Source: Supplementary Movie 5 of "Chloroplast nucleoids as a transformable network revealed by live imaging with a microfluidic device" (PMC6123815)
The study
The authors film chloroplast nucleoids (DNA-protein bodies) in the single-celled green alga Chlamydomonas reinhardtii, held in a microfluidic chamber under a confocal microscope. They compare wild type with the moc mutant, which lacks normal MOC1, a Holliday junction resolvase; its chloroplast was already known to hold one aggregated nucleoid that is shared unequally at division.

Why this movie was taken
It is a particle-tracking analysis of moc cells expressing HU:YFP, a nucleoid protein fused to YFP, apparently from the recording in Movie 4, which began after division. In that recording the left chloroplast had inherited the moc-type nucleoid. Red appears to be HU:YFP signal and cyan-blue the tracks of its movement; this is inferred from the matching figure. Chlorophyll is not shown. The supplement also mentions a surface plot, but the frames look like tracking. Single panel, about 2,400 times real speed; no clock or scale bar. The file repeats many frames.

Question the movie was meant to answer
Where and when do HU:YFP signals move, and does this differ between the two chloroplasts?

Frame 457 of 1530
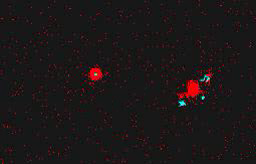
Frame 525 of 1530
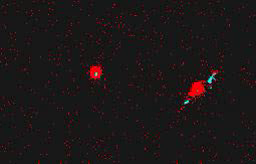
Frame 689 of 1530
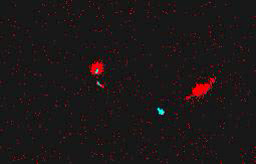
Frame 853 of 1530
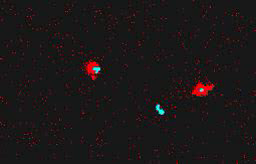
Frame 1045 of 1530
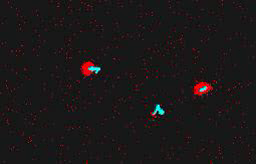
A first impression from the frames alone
A distant particle brightens in place, with no visible journey from a core. Seen: no tracked spot is present there at 525. A faint mark is present at 568 and a tight tangle from 612 onward, with very little displacement until about 853. No intermediate spot is drawn between core and particle. Inference: local assembly of a new HU:YFP focus, probably HU gathering on DNA already there. That would mean a moc chloroplast can start a second nucleoid and is not limited to one. Slow rise into focus is the main alternative.

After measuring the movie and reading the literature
A new DNA-protein spot brightens away from nucleoid
In one mutant algal cell, a spot of chloroplast DNA-binding protein brightened over about three hours roughly 4 micrometres from the existing clump, with no visible particle travelling to it, although a slow drift into view or delivery in faint pieces cannot be ruled out.

Three tests that would settle the cause are missing: z-stacks of this cell, a DNA stain, and photoconversion of the core's HU. None can be run on these files. What follows is one distant spot in one cell.

The observation holds. The tracking movie draws only marks above a threshold, so I measured raw HU:YFP in Movie 4, which aligns with it frame for frame. Before frame 530 the site matches control spots. From about 523 to 707 it climbs to a plateau, roughly 3.3 hours if the last Fig 3c label is the last frame. A ramp beats a step clearly. The spot moves no more than 3 pixels while rising and lies about 3.4 core widths, some 3.9 µm, from the right nucleoid.

No bright traveller crosses the gap. An injection test shows how far that goes: a spot as bright as at 610-640 would be seen in 98% of single images, but one as faint as at 540-580 in only 15%, or 70% of five-image means. One bright particle walking over is unlikely; faint pieces are not excluded.

Local assembly, HU gathering on sparse DNA, remains the best reading at about 60%. Two measurements cut against certainty. The spot is broad when faint and tight later, which focusing also predicts, and a cleft had just deepened beside it. Movie 3, another moc cell, offers partial support. Its first spot also sharpens nearly in place, but a ramp does not beat a step there, and its chloroplast had no visible nucleoid. Its second spot arose away from the first and later moved toward it.

The wider claim that a moc chloroplast is not limited to one nucleoid is only weakly tested. DNA was not stained, and my test of whether both lobes stay one chloroplast failed its control.

The paper draws the spot: arrowheads in Fig 3c, a track in 3d, a thin line in 3e. Its text omits it, and the legend's meaning for arrowheads does not fit. The paper also supplies the idea: emergence from undetectable DNA in Movie 3, specks away from the aggregate in Fig 1h,l, and DNA synthesis away from the bright nucleoid in Fig 4. It says formation is 'mainly' near existing nucleoids, which leaves room for this exception. Searches found nothing closer. What is left is a measured time course and an unusual setting: a new case of a known kind, of modest interest.

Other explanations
1. Slow rise into the imaged volume, about 22%. For: broad then tight; reshaping beside the site. Against: Z-stacks were collected, though the movie's projection is not stated; chlorophyll at the site steady at 51-61 over frames 480-700; the spot stays bright after moving sideways. Not excluded.
2. Delivery from the core in faint or fast pieces, about 14%. For: particles and a tail near the core, the tail pointing roughly at the site at 490-560; spots as faint as at 540-580 are detected in only 15% of single images; Fig 1h,l show scattered specks in moc. Against: one arrival predicts a step, and the ramp wins by about 76 BIC units. Many small arrivals remain possible.
3. The lobe is becoming a separate chloroplast: about 30% within explanation 1, a matter of setting. The chlorophyll path falls from 56 to 46-47 by frames 500-580, no higher than the path between the two cells. Cannot decide.
4. Autofluorescent body or HU:YFP aggregate without DNA, about 3%. Not testable.
5. Tracker or display artefact, about 1%. Raw Movie 4 and Fig 3c-e show the same spot.

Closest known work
PMC6123815 (source, opened) is the nearest. Same: strain type, marker, emergence from invisible cpDNA (Movie 3, Fig 3a,b), the spot itself drawn in Fig 3c-e, DNA synthesis away from nucleoids (Fig 4). Left as new: the measured time course, the near-fixed position, and the setting about 3.4 core widths from an already growing nucleoid, which the text leaves out.
PMC13108849 (2026 review, passages opened): cites network dispersal and MOC1; passages read do not describe new foci in moc.
PMC4154389 (2014 review, passages opened): nucleoid composition; passages read do not describe emergence.
PMC2923531, PMC8113025, PMC7078210: seen in searches, not opened. The original moc and MOC1 papers were not found in the searches, so they are unchecked.

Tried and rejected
- Tracker artefact: rejected by raw photometry and Fig 3c-e.
- Repeated frames: none among decoded frames.
- Whole-field focus or gain change: cores do not dim, but may be clipped.
- Same-chloroplast path test: failed its control.
- Ramp versus step in Movie 3 spot 1: no preference, so it is not used as support for a ramp.
- 80 s per frame (assumed 30 fps): dropped, since Fig 3c +11:30 would then precede the visible spot.
- A spot near the left core also brightens (peak 8 at frame 440 to 27 at 620), which goes against the paper's statement that activity is specific to the minor nucleoid. Ring values after about 770 are contaminated. It lies near a core, so it is not a repeat.
- A later M5 particle (about frame 1179 on) lies beyond Movie 4's end; my measurement was swamped by cyan and is not used.

